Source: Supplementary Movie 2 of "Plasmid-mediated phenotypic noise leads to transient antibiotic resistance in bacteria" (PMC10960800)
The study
The authors use simulations, population assays and single-cell microfluidics to ask how the copy number of a beta-lactamase gene (blaTEM-1), carried on a multicopy plasmid or on the chromosome, relates to how Escherichia coli MG1655 responds to ampicillin.

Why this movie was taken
It shows the control strain MG:GT, with blaTEM-1 and GFP inserted in the chromosome, in one microfluidic chamber at 30 °C. The stated schedule is 60 min in LB, 60 min in LB with 2 mg/ml ampicillin (this strain's MIC), then 120 min in drug-free LB; the medium is printed top left. Left panel: fluorescence overlay, GFP green, red channel (labelled DsRed) magenta. The red signal is rhodamine, added to the ampicillin medium to mark it and as a dead-cell marker. Right panel: segmented cells coloured by assigned state: normal blue, stressed yellow, dead red. The paper calls a cell filamented if its length is more than two standard deviations from the pre-drug mean; whether this defines 'stressed' is not stated. One frame per 10 min; clock in h:min, 00:00 to 04:00. Scale bar 5 µm.

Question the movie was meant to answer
How do individual cells of this strain behave in shape, state and fluorescence before, during and after the ampicillin pulse?

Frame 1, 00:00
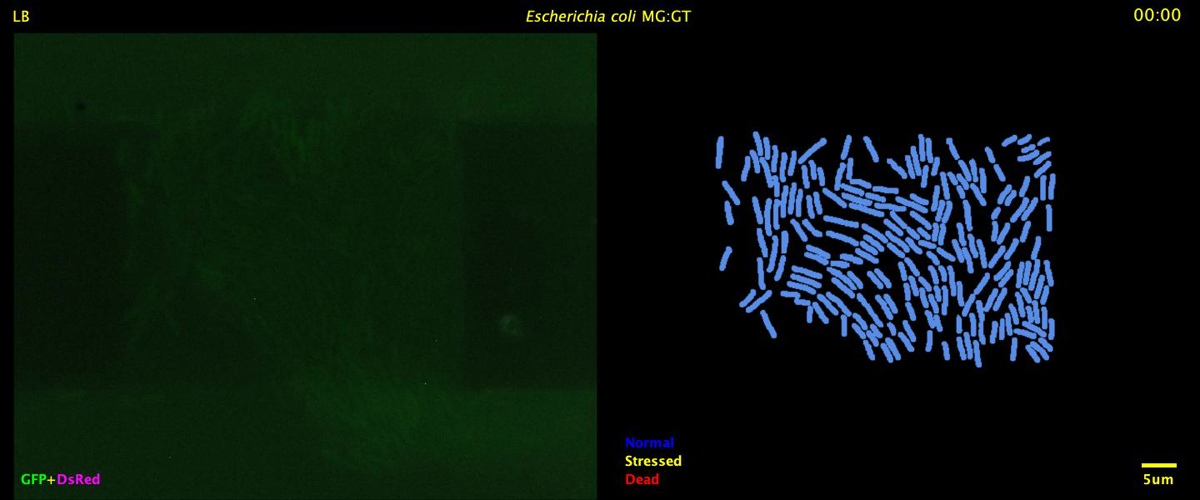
These are Escherichia coli growing as a crowded layer in a microfluidic chamber fed by flowing LB. Each rod elongates by inserting new peptidoglycan along its side wall, then builds a septum at mid-cell and divides. Ampicillin blocks this by acylating the penicillin-binding proteins that cross-link the wall. When septal synthesis, which needs PBP3, fails before elongation does, cells filament; when the wall itself gives way, they lyse. TEM-1 beta-lactamase works in the periplasm, hydrolysing drug that enters through the outer-membrane porins, so survival depends on hydrolysis keeping pace with influx. Here the gene sits on the chromosome, so copy number should vary little between cells, only with replication state. The pulse at this strain's MIC therefore tests how cells with nearly uniform gene dosage cope near their limit.

For now the population is unstressed. Every segmented cell is classed as normal, and most are short, straight rods of roughly 3–5 µm, with side-by-side and end-to-end groups that fit recent division under crowding. GFP barely rises above background across the chamber, as expected from low chromosomal dosage, though it does not measure enzyme activity directly. No rhodamine signal is evident, consistent with drug-free medium and no visible dye-stained dead cells.

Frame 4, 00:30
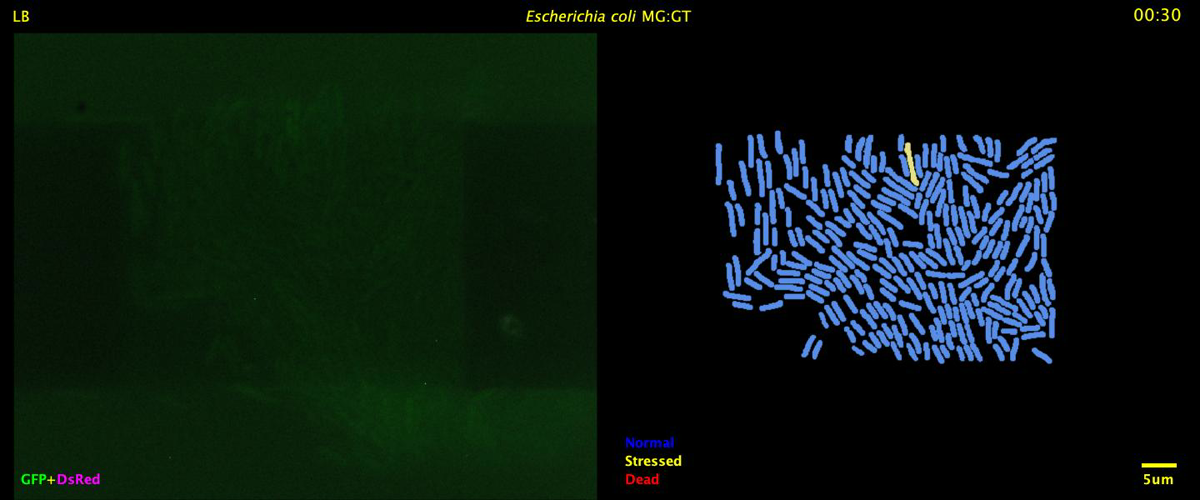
The population is still growing and dividing without drug, and the rods remain short and mostly of similar length, as expected when elongation and septation stay coordinated. The aligned patches of neighbours change position and orientation between successive time points, which suggests that growing cells push one another through the chamber and probably out of its open sides. More cells are segmented than at the start, but much of the increase comes in the first 10 minutes, too fast for division alone at 30 °C, so better detection or cell movement must contribute.

One cell is now classed as stressed. At about 6.5 µm it is twice the typical length of about 3.2 µm, but ampicillin cannot explain it because the medium is still LB. It is probably a cell late to divide, or two end-to-end sisters segmented as one; a length cutoff would catch occasional cells like this in healthy growth. GFP stays near background, and no rhodamine signal or dead-classed cell appears.

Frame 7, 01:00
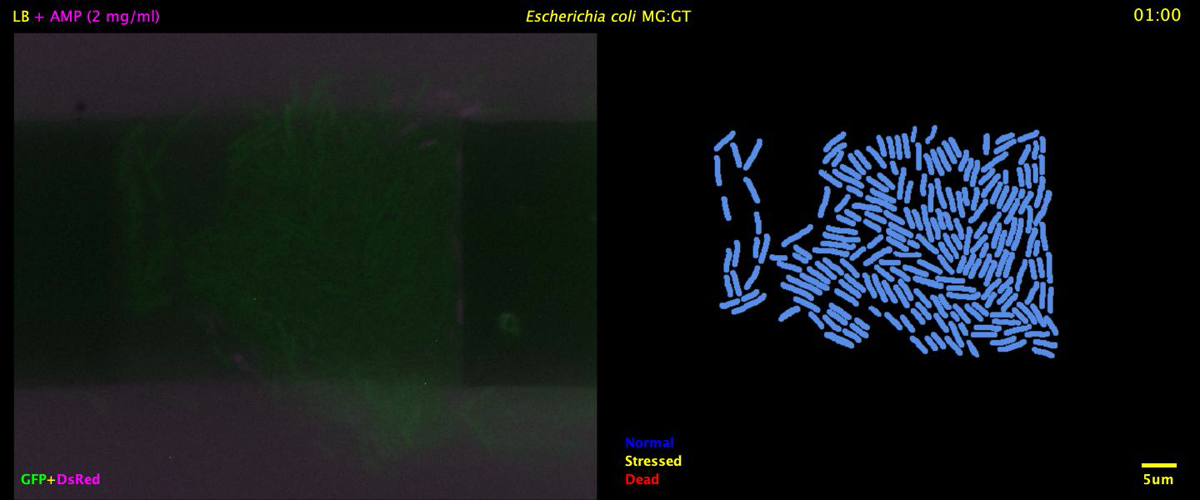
Ampicillin has just reached the population. Rhodamine now fills the flow channels along both open sides, after showing no signal at 00:50, so exposure has lasted under about 10 minutes. The dim dye inside the chamber probably reflects a thin liquid layer packed with cells; a molecule as small as ampicillin should diffuse across in seconds to minutes, though TEM-1 hydrolysis may lower its level among the cells. Every segmented cell is classed as normal, with no clear filamentation or lysis. Inhibited septation would need further growth to show as length. Rhodamine along one chamber edge could be medium or stained cells.

Before the drug, a gap opened between the cells along one side wall and the main mass, probably as growth and flow expelled cells.

Stressed calls came and went in plain LB. One of two at 00:50 was no longer than its neighbours, so my earlier length-cutoff explanation cannot cover all of them; segmentation or classification error is likely.

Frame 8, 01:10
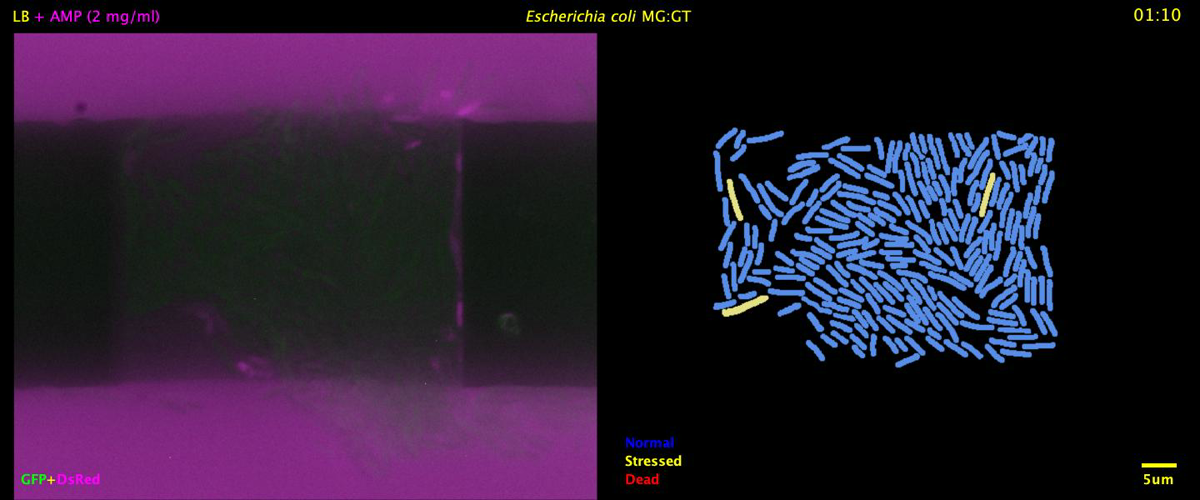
The full antibiotic dose appears to reach the population only during this interval. Rhodamine in the flow channels is now about three times brighter, so the 01:00 note caught only the leading edge of the pulse. Dye also enters the cell-free pocket at the chamber mouth but stays low among the packed cells, as expected if intact cells displace or exclude it.

Growth continues under drug: the median cell length edges up from about 3.7 to 4.0 µm, and cells now occupy much of the gap beside the side wall, though cells shifting position could also fill it. Three cells are classed as stressed, each about 6.5–7 µm long. This could be early septation block, but similar calls arose in plain LB. Most cells remain short, and none is classed as dead.

Several small bright bodies at the margin of the cell mass take up rhodamine. Some were faintly visible at 01:00, so they may be cells or debris already permeable before the full dose. GFP does not fall: its level among the cells is unchanged or slightly higher, and it only looks dimmer because the dye overlay greys the field.

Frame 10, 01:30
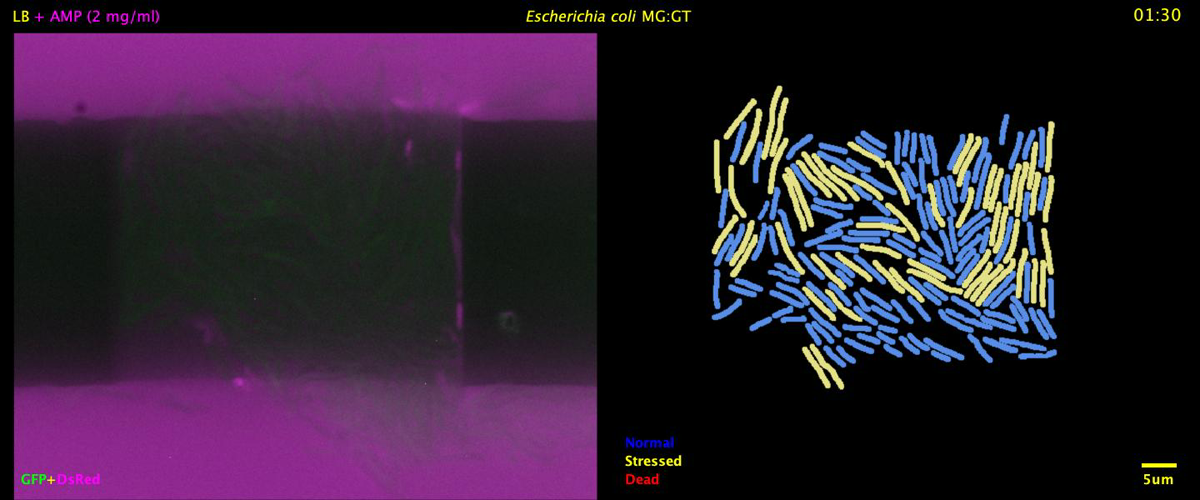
Ampicillin is now blocking division across much of the population while elongation continues. Stressed calls rise from 3 cells at 01:10 to roughly two dozen at 01:20 and about a quarter to a third of cells by 01:30, far beyond the sporadic calls in plain LB. Many of these cells are 6–8 µm long, and even normal-classed cells are generally longer than before. That growth fits about 20 minutes of elongation with few divisions, probably because PBP3 is inhibited before the elongation machinery; SOS-induced SulA could contribute.

Fewer cells are segmented, plausibly because lengthening rods push neighbours out of the chamber; some now protrude into the flow channels. Lysis is not evident, with no dead-classed cells and no spread of rhodamine staining.

Stressed cells often lie in aligned groups, perhaps related cells of similar age. Many cells near one open mouth remain normal-classed, so proximity to fresh drug alone does not explain the pattern, despite nearly uniform gene dosage.

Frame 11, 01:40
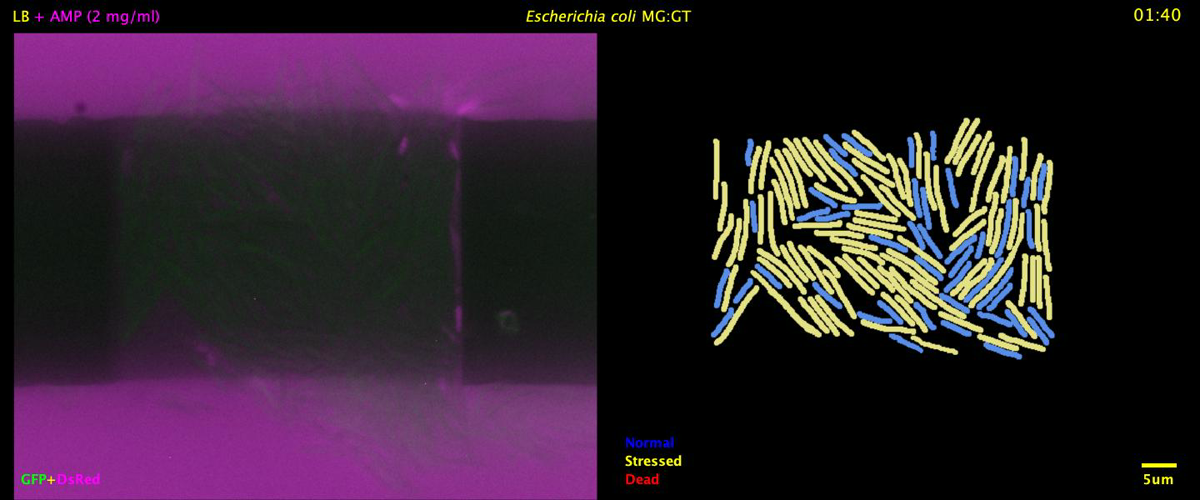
Division block has spread from a minority to most of the population: roughly 70% of segmented cells are now classed as stressed. Many reach about 6.5–9 µm, so envelope growth continues while septation lags, consistent with PBP3 inhibition. Fairly uniform gene dosage could help cells respond nearly together, but the abrupt rise overstates the change. The label follows length closely, switching near 6.4 µm, so gradual lengthening carries many similar cells past that cutoff at once. A few apparent filaments of 12 µm or more could be end-to-end neighbours segmented as one.

Remaining normal-classed cells are shorter, mostly 5–6 µm, perhaps because they divided shortly before the block; even they exceed the usual pre-drug length. Stress now also extends to the mouth that was mostly normal-classed at 01:30, so that pattern was transient, though shifting cells may contribute.

Fewer cells are segmented. The dye-filled pocket at that mouth, present since the drug arrived, narrows to a wedge as long cells lean across its edges, and filaments protrude into the channel. Displacement is more likely than lysis, since no cell is classed as dead and rhodamine staining has not spread.

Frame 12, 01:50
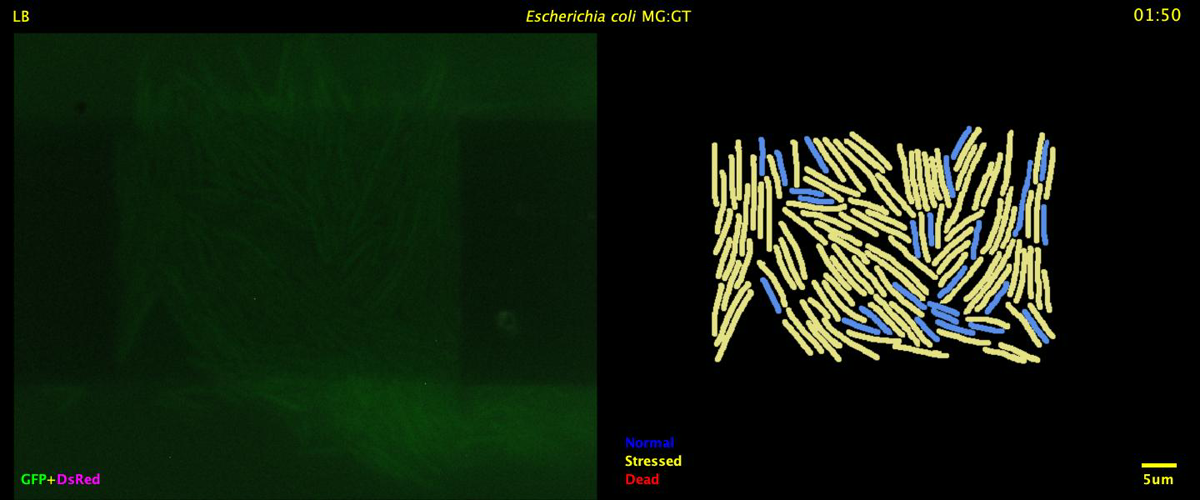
The antibiotic has gone from the medium, but the cells remain blocked in division. Rhodamine disappears from both flow channels between 01:40 and 01:50 and the label returns to LB. Full-strength dye was seen only from 01:10 to 01:40, so the full dose lasted between 30 and 50 minutes, less than the stated hour. Stressed calls still rise, from about 70% to over 80% of segmented cells, and many are now about 7–10 µm long. The frames cannot tell whether this growth came before or after washout. A delay is expected, because acylated PBPs recover slowly and dividing again probably requires newly made PBP3; lingering SulA could add to it.

The rhodamine along the side wall and in the small marginal bodies vanishes too. That does not identify it: in the plasmid strain's movie, stained dead cells also lose most of their dye within about 20 minutes of washout, so trapped medium and permeable cells both remain possible. No cell is classed as dead, but without dye that is now weaker evidence. GFP among the packed cells is only slightly above its pre-drug level, and in the cell-free channels it is back at that level, so there is no marked induction.

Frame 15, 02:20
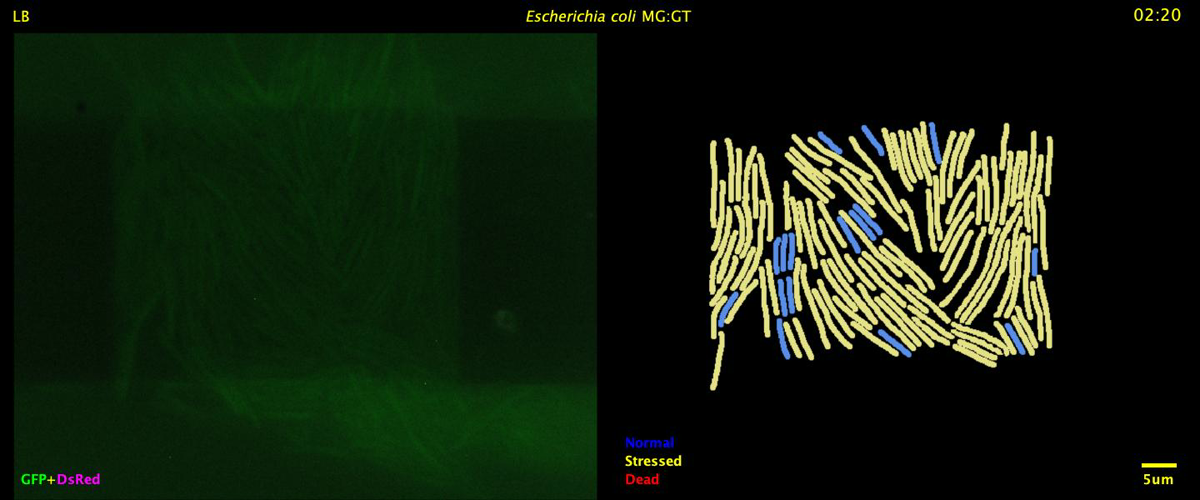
Filamentation peaks well after washout. In drug-free LB the stressed share rises to about 95% by 02:10, when only about six cells are classed as normal, and many cells reach 8–11 µm. Elongation therefore outlasted the pulse while septation stayed blocked, as expected if acylated PBP3 must be replaced by new synthesis.

By 02:20 about fifteen cells are classed as normal. Several are about 5.5 µm long, lying side by side or end to end where 8–10 µm cells lay at 02:10. Mid-cell division of neighbouring filaments could produce this, but so could split segmentations: whole rows of neighbours are cut at the same level, and the faint GFP shows no boundaries that would settle it. A return of division is therefore not yet established. The normal label here means little more than a length below about 6.4 µm, so these cells, still longer than most pre-drug rods, need not have recovered.

Continued growth pushes filaments out of both chamber mouths. No cell is classed as dead and the cell mass remains dense, so extensive lysis is unlikely. GFP stays low, with no clear induction.

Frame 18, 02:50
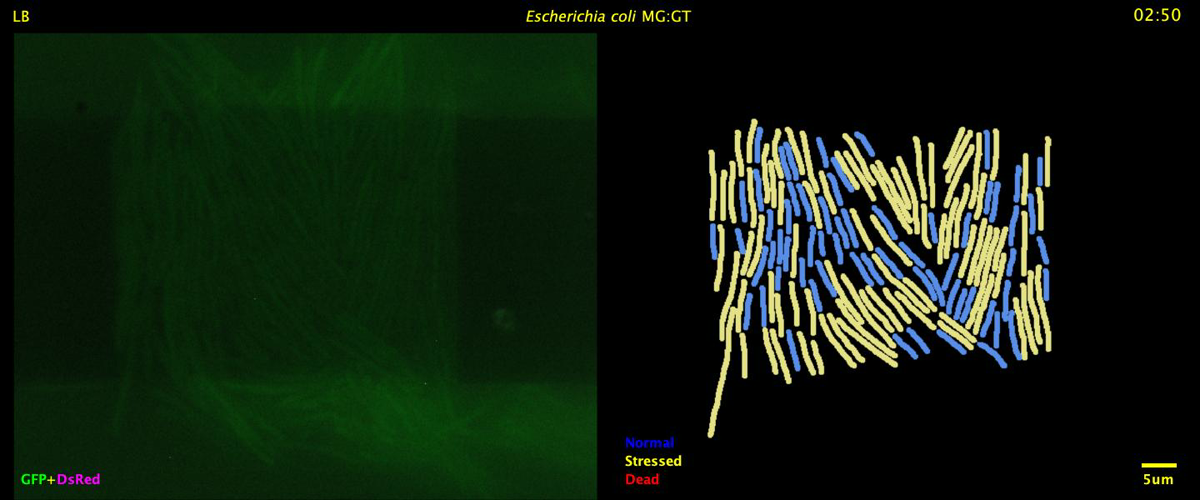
Division is now restarting across the population, roughly an hour after the drug left. Normal-classed cells stay at about an eighth of the population through 02:30, approach a quarter at 02:40 and reach roughly 40–45% by 02:50, while the number of segmented cells climbs. Many of the new normal cells are about 5–6 µm long and lie end to end in files where long filaments lay ten minutes earlier, as expected if filaments are first cut into halves. They are still about half as long again as pre-drug rods, so falling below the stressed cutoff is not yet a return to normal size. A reserve of septation sites could explain the fast rise: in filaments made by depleting FtsZ, potential septation sites survive and all become active once FtsZ returns (PMC5061873). PBP3-blocked filaments may hold a similar reserve, but that is a guess here.

The rows of short cells marked at 02:20 give way to cells of about 8.5 µm at 02:30, so most were probably split segmentations. Similarly, some apparent 15 µm filaments at 02:40 may be joined neighbours.

Recovery is uneven, with many 7–10 µm cells still stressed. None is classed as dead, and GFP remains low.

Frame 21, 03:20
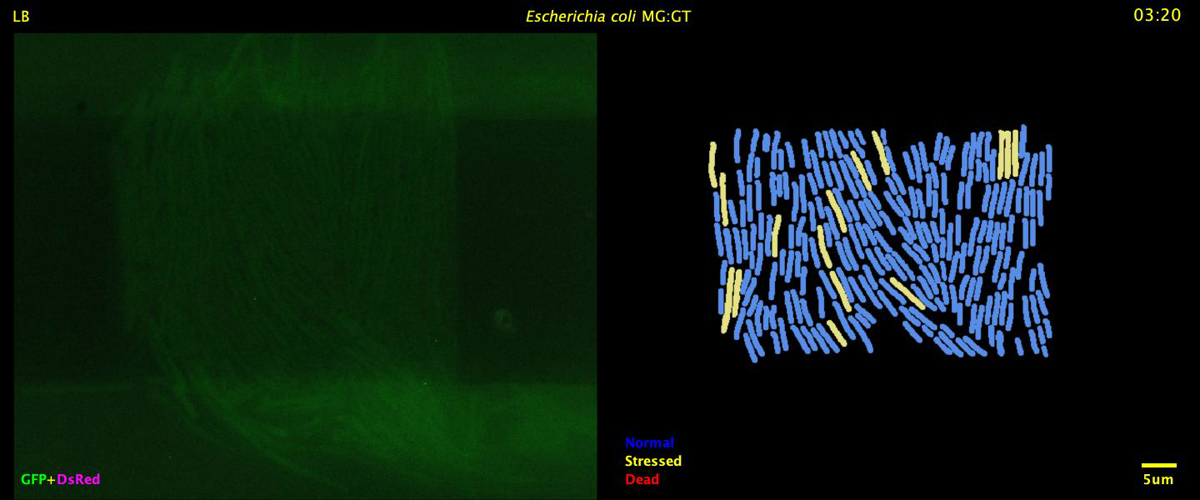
The population completes its delayed divisions, and filamentation proves reversible. Normal-classed cells rise from about 40% to nearly 60% by 03:00, then jump to nearly 90% by 03:10 and about 93% by 03:20. A stack of 7–8 µm neighbours that was still undivided at 03:00 becomes tiers of 3–4 µm cells ten minutes later. The short cells persist through 03:20, so most are real divisions, not split segmentations like those at 02:20.

Septation now outpaces elongation, bringing the median length down to about 4.3 µm by 03:20, still roughly a quarter above the pre-drug 3.4 µm. Because growth probably continued, many filaments likely needed more than one cut. The jump partly reflects many halved cells crossing the cutoff together. The uneven recovery at 02:50 was therefore mostly a 20-minute difference in timing, which fits uniform gene dosage without proving it.

About fifteen stressed cells remain, mostly 6.5–7 µm. Almost no pre-drug cell was that long, so they are more likely late dividers than ordinary pre-division cells. None is classed as dead, and GFP stays low.

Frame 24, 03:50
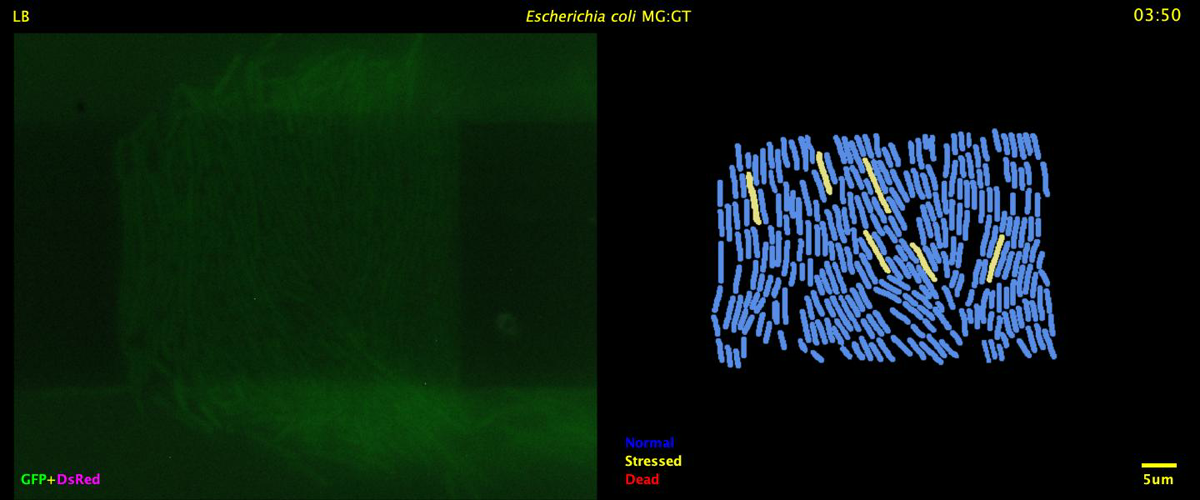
The population has returned to ordinary growth and division, about two hours after the drug left. Stressed calls fall from about fifteen to about seven by 03:30, then hold at six or seven among well over 200 segmented cells. Most cells remain about 3–5 µm long across these 30 minutes, probably close to one doubling time in LB at 30 °C, so division must again be keeping pace with elongation, rather than just clearing a backlog of septa. The median, about 3.8–4.0 µm, is still a little above its pre-drug value of 3.4 µm.

The remaining stressed cells change from frame to frame and are mostly 6.5–8 µm long. At roughly 2–3% they are few, but before the drug such calls were 1% or less. The label switches near 6.4 µm, about four standard deviations above this chamber's pre-drug mean, so these are not simply the upper tail of a two-standard-deviation rule set here. They are probably late dividers or joined neighbours in a population whose lengths have not quite settled. One apparent 9–10 µm cell at 03:40 and 03:50 is the clearest candidate for either, perhaps moved by crowding.

Growth still pushes cells out of both mouths. No cell is classed as dead, though dye is absent, and GFP stays low.

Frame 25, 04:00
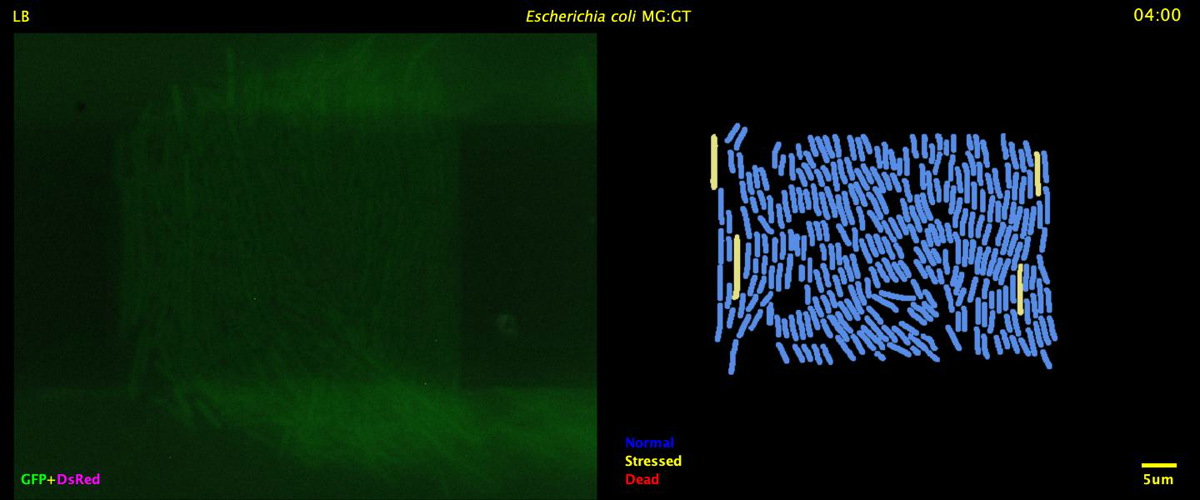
The population ends the movie still dividing normally, with only four stressed calls left among well over 200 cells. Many cells in the middle of the chamber look slightly shorter and more numerous than at 03:50, about 3–4 µm, and the median of about 3.6 µm is now close to the pre-drug value of 3.4 µm. That could be a fresh round of divisions, perhaps partly synchronised because so many cells divided around 03:10, but one interval cannot separate this from segmentation changes.

All four stressed cells lie near the side walls, where none was marked ten minutes earlier except one toward the far side. The longest, about 9–10 µm, sits where shorter cells lay end to end, and no cell could grow that much in ten minutes. It is therefore probably joined neighbours or a displaced cell, not renewed filamentation.

Across the experiment, this population blocked division, filamented and recovered largely together, with no dead-classed cells. GFP in the packed chamber drifts up by only about a fifth from start to end, without an abrupt jump at the pulse, and glow from cells piling up at the mouths could contribute, so it does not show induction. Expelled cells were not followed, so their survival is unknown.

